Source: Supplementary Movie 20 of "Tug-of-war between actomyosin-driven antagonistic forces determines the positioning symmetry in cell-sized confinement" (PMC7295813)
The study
The authors enclose actin-intact cytoplasmic extract of Xenopus laevis eggs (metaphase) in cell-sized compartments, mostly round droplets in oil, and ask how actomyosin affects the position of a "cluster", a nucleus-like spherical body of accumulated cytoplasmic material including organelles. There are no living cells in the frames.

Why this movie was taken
It extends the work to non-circular shapes. Extract fills PDMS microwells about 200 µm deep, passivated with PEG and covered by mineral oil with a PEG-based surfactant, to reduce protein adhesion at the boundary. The paper's standard extract contains TMR-LifeAct, which labels actin filaments (presumably the yellow signal here), and nocodazole to block microtubules. Three differently shaped chambers are shown side by side: two-lobed, three-lobed, and a circle with flattened parts. Each has its own clock (min:s), 0:00 to 3:00; what time zero marks is not stated. Observation at about 20 °C. White scale bars; length not stated in the text available.

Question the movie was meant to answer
How does the F-actin signal behave over time in chambers that are not circular, and where is the cluster relative to the chamber outline?

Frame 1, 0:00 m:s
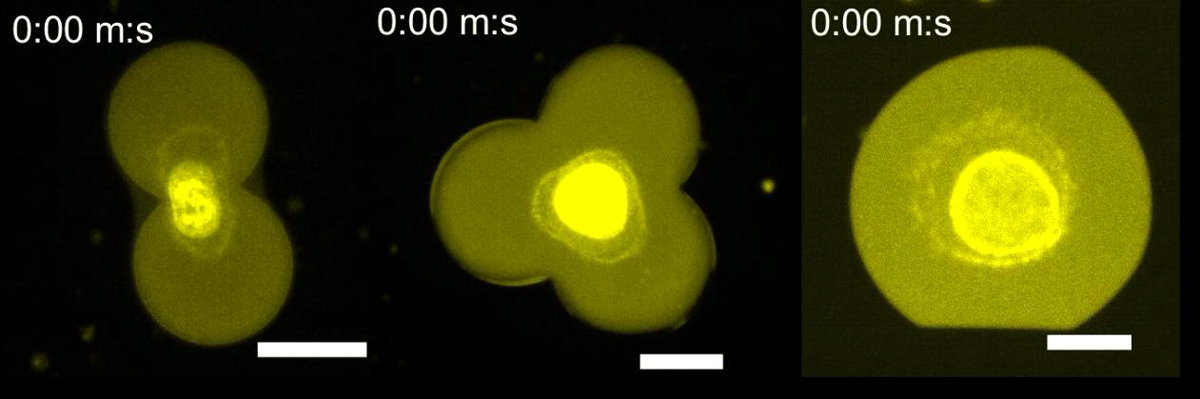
Each chamber holds egg cytoplasm without a cell: actin, myosin II, crosslinkers, organelles and an ATP supply, in a metaphase-arrested state. With nocodazole blocking microtubules, actomyosin is the likely main force generator. In extracts like this, actin assembles into a network that contracts and carries organelles inward until they pack into a cluster; in round droplets the contraction then recurs as waves that start at the boundary and converge on the centre [PMC13639344]. The chambers here test whether such activity follows the outline when it is not a circle, and where it leaves the cluster.

The extract has already contracted at clock zero, since every chamber contains a compact, LifeAct-rich cluster. It sits in the neck joining the two lobes, where the three lobes meet, and near the middle of the flattened circle. The second and third lie well clear of the walls; the one in the neck is clear of the lobes' outer walls but lies nearer to one side of the constriction than the other. A fainter actin band surrounds each cluster, probably a contracting network caught partway in, though one frame cannot show its motion. The band's shape hints at the geometry: it extends into both lobes in the first chamber, forms a rounded triangle in the second, and is patchy and nearly round in the third. Myosin is unlabelled, so its role is inferred.

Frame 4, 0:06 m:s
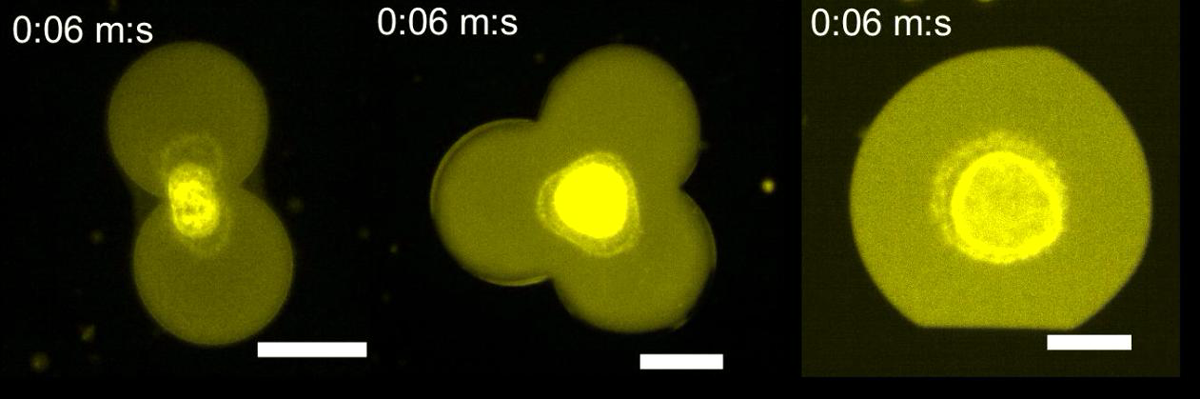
The actin bands around the clusters are contracting, which supports the earlier reading of a network caught partway in. In the flattened circle, the patchy LifeAct ring closes on the cluster within 6 s and becomes narrower and brighter. Its distant side, away from the long flat wall, travels farthest, losing about two thirds of its gap, while the near side, already almost touching, merges with the cluster rim. Myosin II pulling on crosslinked filaments would probably do this, concentrating actin as the ring shrinks. Actin assembling ever closer to the cluster could look similar, but the ring's patches draw together as it shrinks, which favours contraction.

In the other chambers the bands edge in more slowly. The rounded triangle loses roughly a quarter of its gap with its shape largely kept. In the two-lobed chamber the upper lobe's arc retreats by about a third of its gap, while the lower lobe's arc, already close to the cluster, hardly moves. All three clusters stay nearly in place, even with the uneven ring in the flattened circle, so this contraction adds material around the cluster without visibly relocating it. No new band has appeared near the walls.

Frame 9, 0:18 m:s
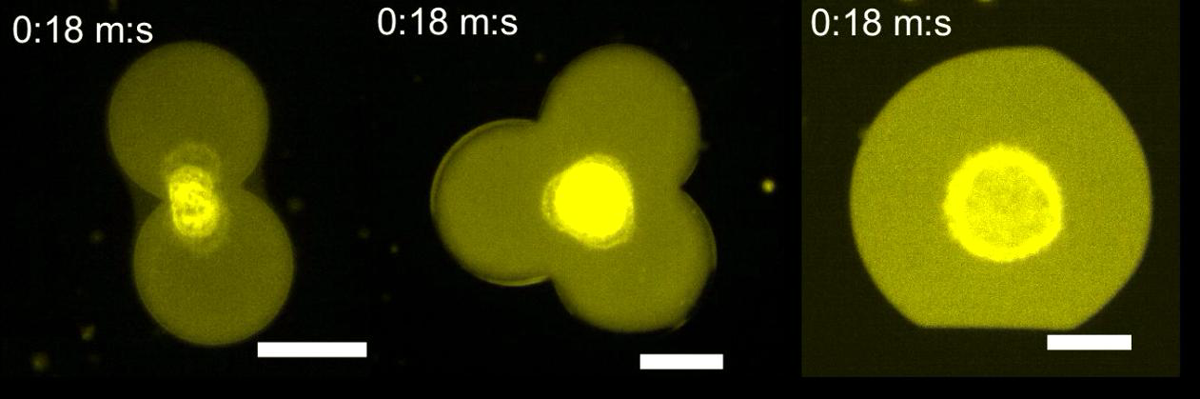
The contracting networks are reaching their clusters, with the flattened circle finishing first. There, the ring meets the cluster by 0:12 and is packed into its rim by 0:18, leaving a rim thickest on the side where the ring had farthest to travel. The opposite edge hardly moves, so the wave adds actin to one flank without visibly pushing the cluster aside. The cluster probably stops the wave because its packed organelles and actin resist further compaction. The rim stays richer in LifeAct than the interior, which would fit a shell of newly delivered filaments around older material whose actin has partly disassembled.

In the three-lobed chamber, the triangular band tightens and rounds as it joins the cluster, so the imprint of the outline is lost near the centre. In the two-lobed chamber, the arcs draw back toward the neck but remain distinguishable. No replacement band is visible in the surrounding cytoplasm, so recurrence is still untested.

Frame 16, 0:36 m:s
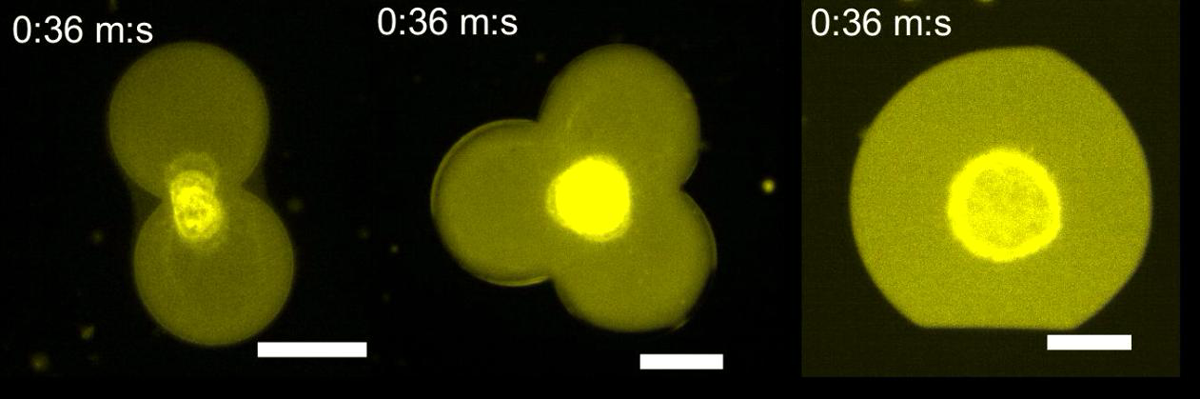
The extract is finishing one contraction and probably starting to rebuild the network for the next. In the flattened circle, the newly delivered actin keeps compacting after the ring arrives: the ragged rim draws in slightly and becomes smoother, while the LifeAct-poorer interior stays distinct. In the three-lobed chamber, the last of the band merges with the cluster. The two-lobed chamber remains slowest, its faint arc creeping closer to the cluster. Contraction into a packed body probably slows because resistance rises as the material compacts.

From just before 0:30, very faint curved LifeAct structures emerge in the lower lobe of the two-lobed chamber and the upper lobe of the three-lobed one. Filaments reassembling from the cytoplasmic actin pool and starting to contract could produce these, the first hint of recurrence. They are barely above background. Over the same seconds each of these two clusters creeps toward the lobe where the structures appear, by about 3 to 5% of its length, so a new network still attached on the far side could be tugging on it. Relaxation after the last contraction could also do this. The flattened circle shows neither new structures nor a shift of its cluster.

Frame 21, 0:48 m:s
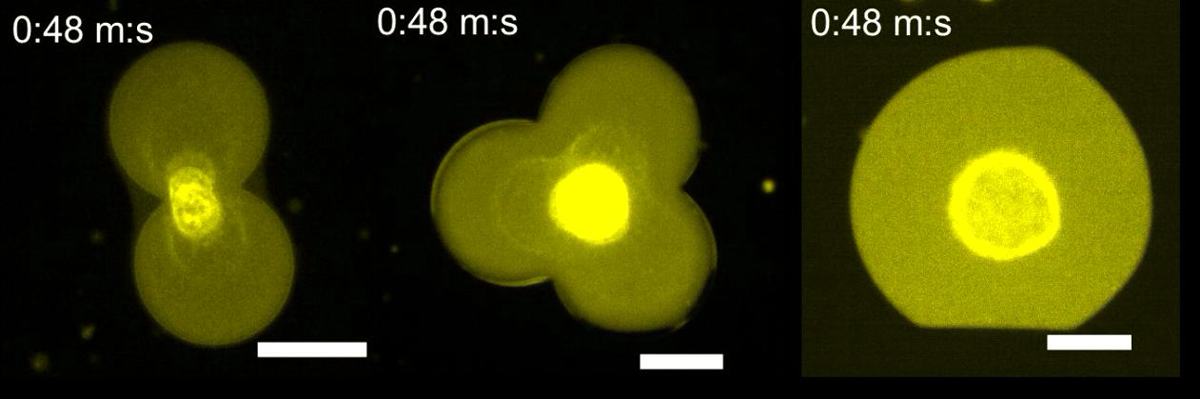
The extract is now starting a second contraction, so the faint structures seen earlier were probably a rebuilt actin network. In the three-lobed chamber, the first streak moves toward the cluster and joins a thin LifeAct contour. By 0:48 one arc bows into the left lobe and another into the upper lobe, meeting in an inward-pointing cusp opposite the notch between them. The network thus carries a shrunken imprint of the chamber outline. It probably pulls away from the whole boundary, and the cusp lies closest to the cluster because the wall there starts closest.

Two clusters now reverse direction. The three-lobed chamber's cluster moves away from the upper lobe by about 7% of its diameter in 12 s, and the two-lobed chamber's cluster moves back from the lower lobe by about 5% of its length. Each is leaving the lobe in which the new network appeared first. The closing network may push or drag the cluster ahead of it before the other side has matched it; myosin is unlabelled, so the force is a guess.

In the two-lobed chamber, the old cap packs onto the cluster while faint new strands appear in both lobes, converging on the neck. The flattened circle's rim barely changes and no new ring is visible, so its cycle is probably out of step with the others.

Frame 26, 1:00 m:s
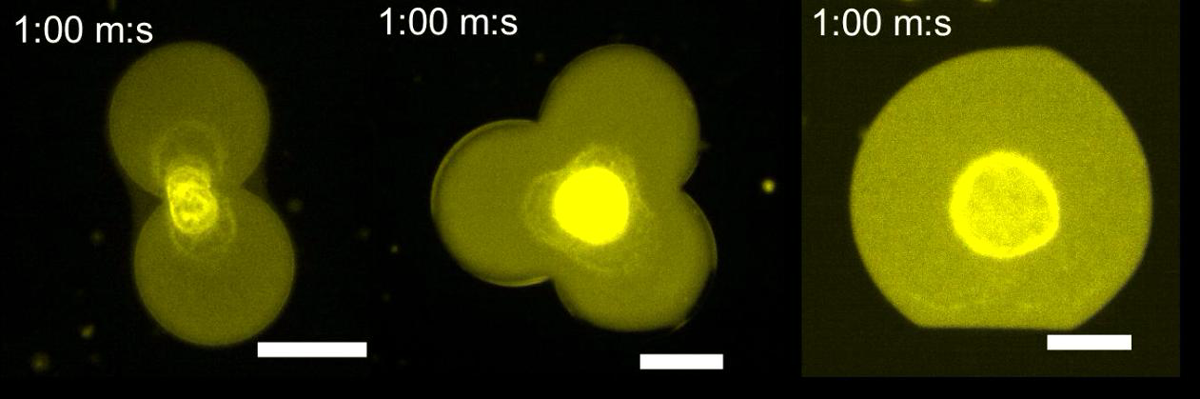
The second contraction now involves all three lobes of the three-lobed chamber, and the flattened circle is probably starting its own. In the three-lobed chamber, a faint LifeAct arc emerges in the third lobe by about 0:54, trailing those in the other two. By 1:00 the arcs form a three-bulged contour around the cluster, and the left arc's gap to the cluster has roughly halved in 12 s. The contour brightens as it closes, as expected if myosin compacts a connected network. Its bulges suggest the network follows the outline well inside the extract, with staggered timing between lobes.

In the two-lobed chamber, the strands become rounded arcs that retreat from both lobes toward the neck. The clusters in both lobed chambers complete their swing as the arcs close. Since 0:36 the one in the three-lobed chamber has moved away from the upper lobe, toward the late third lobe, by about a tenth of its diameter, and the one in the neck has moved toward the upper lobe by about 8% of its length. Uneven timing of the pull from different lobes would shift a cluster like this.

In the flattened circle the cluster stays in place while a faint, patchy band appears near the long flat wall at 1:00, the wall nearest the cluster. This probably marks network rebuilding; inward motion remains to be seen.

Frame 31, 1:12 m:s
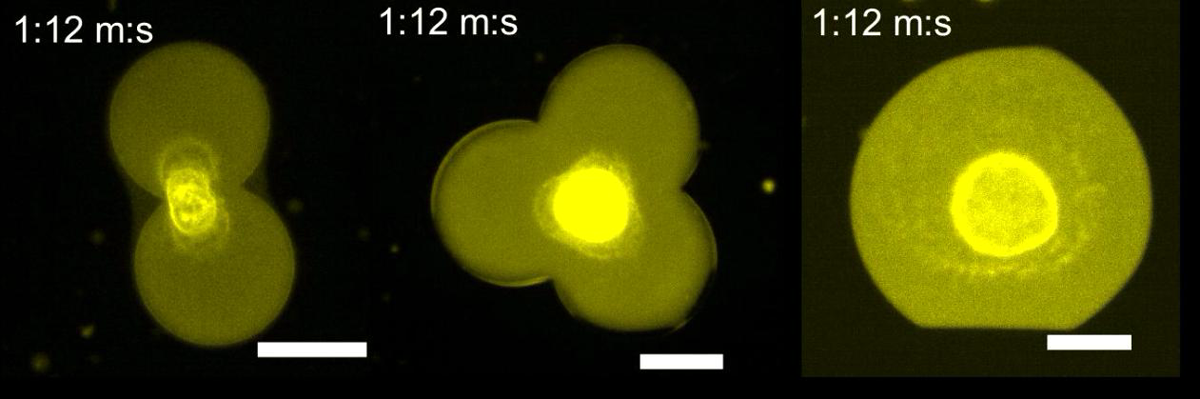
The flattened circle is now contracting again: the faint band near its long flat wall was indeed a rebuilt actin network. The band moves inward by about a third of a cluster diameter in 12 s, becoming brighter and clumpier as it nears the cluster, as expected if myosin II draws crosslinked filaments together. By 1:12 LifeAct patches curve around one flank, while the far side shows only faint mottling. The wave therefore reaches the cluster unevenly, first from the nearest wall, resembling the lopsided ring at clock zero. That puts one cycle at a little over a minute, though this is a single repeat.

In the three-lobed chamber, the contour tightens onto the cluster and its bulges blur into a rounder halo, again losing the outline's imprint near the centre. In the two-lobed chamber, the arcs from both lobes keep closing on the neck more slowly. None of the clusters visibly shifts, so even the one-sided early arrival does not push its cluster away from the flat wall.

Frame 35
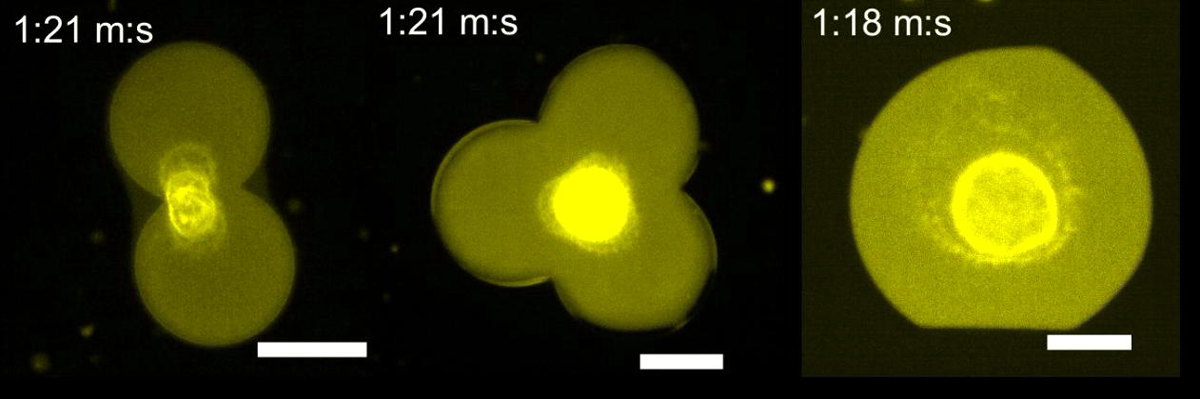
The actin network in the flattened circle is now closing on its cluster from all sides, on a staggered schedule. In the 6 s to 1:18, the clumpy band from the long flat wall closes nearly all of its remaining gap and begins merging with the cluster rim. LifeAct patches draw in along both flanks, while faint strands condense on the far side, still roughly a quarter to half a cluster diameter away. The far network was probably present as the earlier mottling and becomes visible as contraction concentrates it. Its lag fits a longer path from a more distant wall. This lopsided ring closely resembles the one at clock zero, strengthening the estimate of a cycle slightly over a minute. The cluster still holds its position despite the uneven arrival.

In the three-lobed chamber, the halo packs slightly tighter around the cluster, and in the two-lobed chamber the arcs barely advance, consistent with compaction slowing near the centre. Neither shows a new network in its lobes yet.

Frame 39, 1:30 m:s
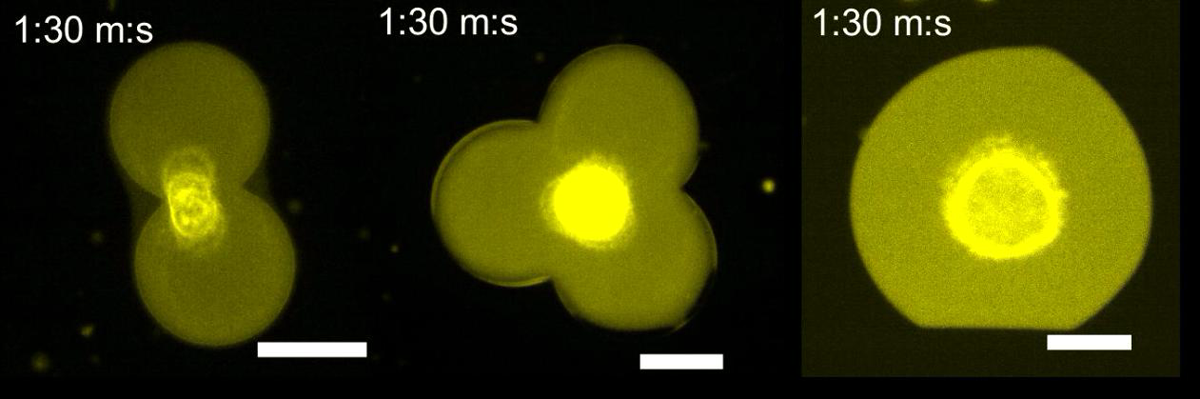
The second contraction in the flattened circle is now delivering its actin to the cluster, and the far side arrives last. Between 1:18 and 1:24 the band from the long flat wall merges into the rim, while the far-side LifeAct patches close about half of their gap. By 1:30 they form only a ragged cap pressed against the rim. At least one far patch seems to persist as it travels inward, which favours myosin II pulling an existing network over actin assembling ever closer in. The far patches cover less distance in the second 6 s than in the first, probably because there is less network left to shorten and the packed cluster resists.

The ring meets the cluster about 78 s after it did so at 0:12, which refines the cycle estimate. The cluster holds its place, so even the staggered arrival causes no visible displacement.

The other two chambers are just beginning to show rebuilt filaments. By 1:30 a very faint LifeAct streak stands beside the notch in the upper lobe of the three-lobed chamber, and signal along one flank of the two-lobed chamber's upper lobe rises slightly. Their clusters creep back the way they came, toward the upper lobe in the first and the lower lobe in the second, by a few per cent of their length.

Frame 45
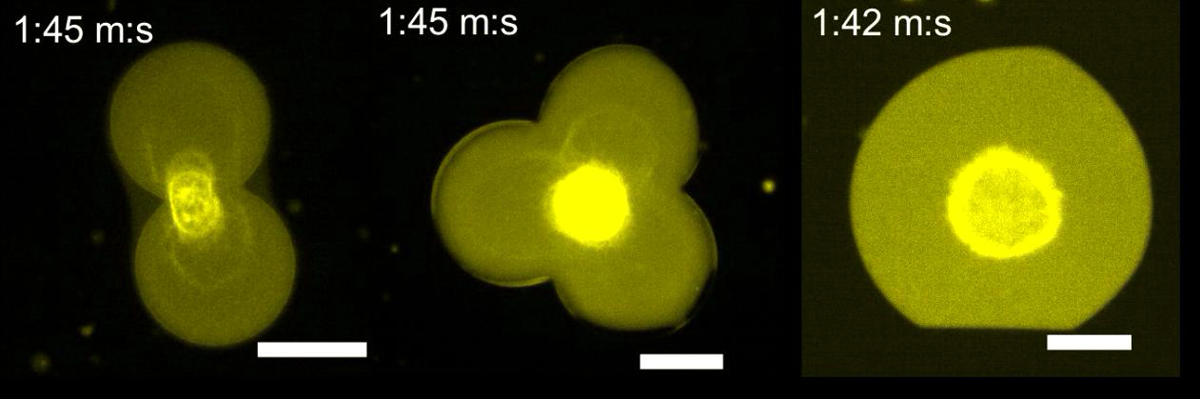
The two- and three-lobed chambers are now beginning a third contraction, as the faint first filaments become a network. LifeAct strands emerge in both lobes of the two-lobed chamber by about 1:36, and by 1:45 they form arcs converging on the neck. Older actin still caps the cluster there, so a new network appears before the previous one is fully packed. In the three-lobed chamber, the streak in the upper lobe becomes a curved arc, again with a cusp near the notch beside the left lobe. The arcs stood at matching positions between 0:42 and 0:45, giving a cycle of 60 to 63 s, shorter than the 78 s in the flattened circle. Chamber size could contribute, since in round droplets the wave period lengthens only weakly with diameter [PMC13639344]; extract activity could too.

The clusters in both lobed chambers again turn round as the new arcs form. After creeping toward the upper lobe until about 1:36, the one in the three-lobed chamber starts moving away from it, and the one in the neck leaves the lower lobe. The reversal recurs at the same stage as in the previous cycle, so it belongs to the wave rather than being random drift.

In the flattened circle, the ragged far-side cap packs into the rim by 1:36, then the rim draws in slightly. No new ring is visible and the cluster holds its position.

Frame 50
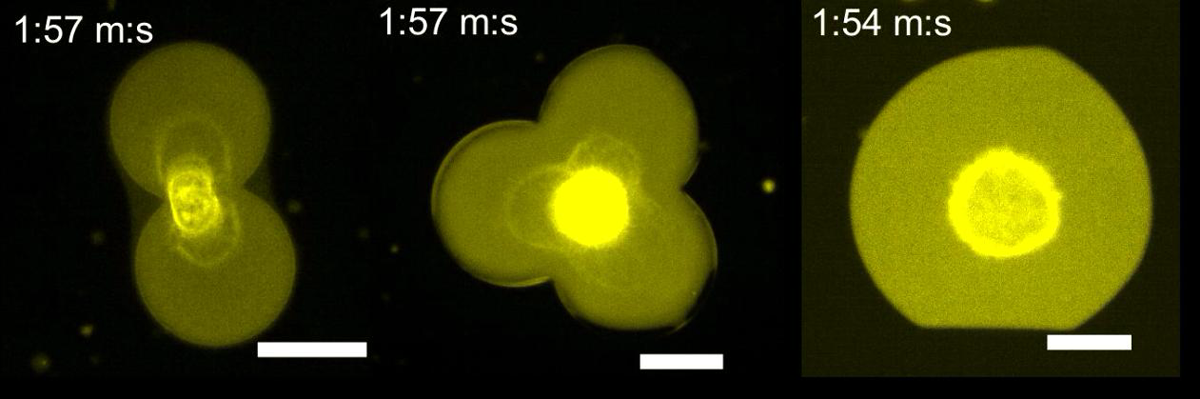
The third contraction now spans both lobed chambers, and it repeats the second in shape and order. In the left lobe of the three-lobed chamber, two LifeAct strands appear first along the flanks; by 1:51 a faint tip links them into a closed arc. That arc then loses somewhat more than a quarter of its gap to the cluster in 6 s, brightening as it closes, while the upper lobe's arc also tightens. The cusp between them stays beside the cluster, and a very faint arc in the third lobe again trails. The left arc was at this distance at about 0:51, supporting a cycle of just over a minute. The repeated lag suggests a lasting local difference, perhaps in lobe geometry, rather than random initiation.

In the two-lobed chamber, strands become rounded arcs drawing toward the neck from both sides. The clusters complete a second swing with these arcs: since 1:36 the one in the three-lobed chamber has moved away from the upper lobe by about 6% of its diameter, and the one in the neck has moved toward the upper lobe by about 5% of its length. In a round droplet of the same study (Supplementary Movie 12), a cluster also swings back and forth; the study attributes this to waves acting against actin bridges to the wall. Something similar may act here, although no distinct bridge is visible.

The flattened circle shows no new ring, consistent with its longer cycle, and its cluster does not move.

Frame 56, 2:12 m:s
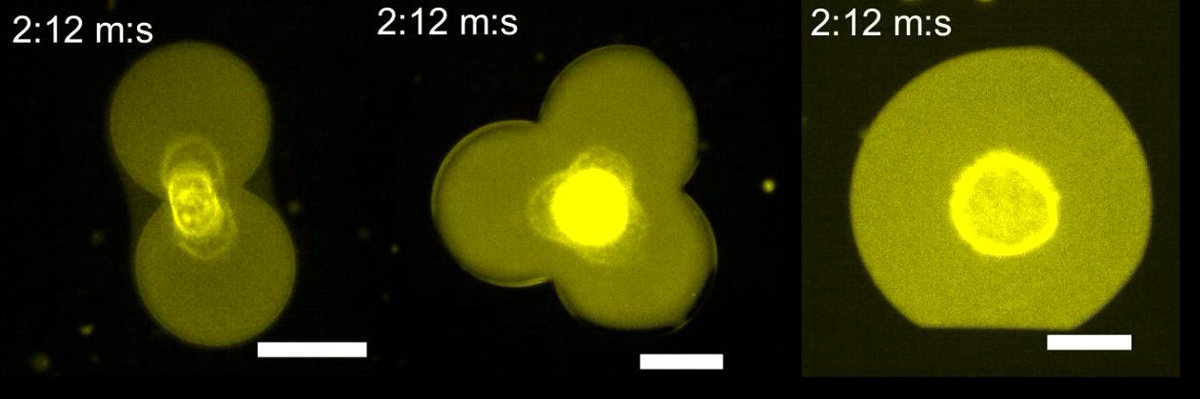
The third contraction is now compacting onto the clusters in both lobed chambers, with each network taking up the shape of the space it closes through. In the three-lobed chamber, the left lobe's LifeAct arc loses roughly half of its remaining gap in 15 s. The three bulges begin to blur into a halo, with the left arc now where it was at about 1:06, so the cycle of just over a minute holds.

In the two-lobed chamber, the upper lobe's arc brightens and its tip retreats toward the neck by nearly half of its gap. Its two flanks also draw together, narrowing the arch near the neck by about a quarter. The network thus shortens in both directions, but the tip travels about twice as far as either flank, as expected if there is more network to shorten along the lobe than across it. The lower arc loses about a third of its gap.

In the flattened circle, the delivered actin smooths and the whole rim draws inward, so the cluster's area has fallen by roughly a seventh since 1:30. Compaction and filament disassembly could both contribute. A 78 s cycle would bring a new band at about 2:18, and by 2:12 there is only a trace of mottling near the long flat wall. The clusters move little in this interval.

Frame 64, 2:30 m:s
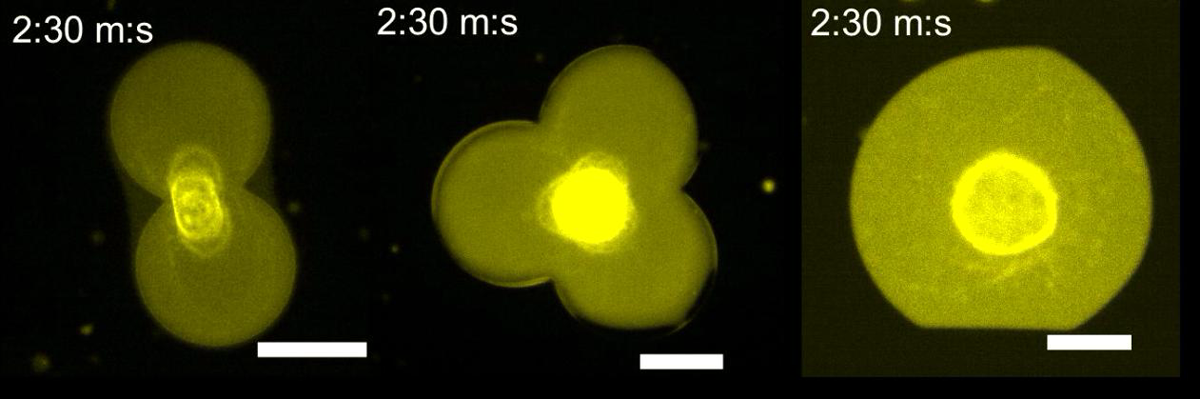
The flattened circle is starting its third contraction, on the schedule its earlier cycles predicted. LifeAct mottling is clear near the long flat wall at 2:18, about 78 s after the first faint band at 1:00. By 2:24 it condenses into oblique streaks, which lie closer to the cluster by 2:30, while fainter strands emerge along the flanks and far side. The network again becomes visible first between the cluster and its nearest wall. This repeated asymmetry points to geometry, or the cluster's off-centre position, setting the order of arrival.

In the three-lobed chamber, the remaining bulges pack into a tight, nearly round halo, and by 2:30 a very faint streak is back beside the notch in the upper lobe, just as at 1:30. In the two-lobed chamber, the upper arc's tip loses about a third of its gap in 18 s, slower than before, as expected if compaction meets rising resistance. Faint strands line its lower lobe from about 2:24, so the next network rebuilds before the old one has fully packed. The clusters in both lobed chambers creep again toward the lobe where the new filaments show, by a few per cent of their length, while the flattened circle's cluster stays put.

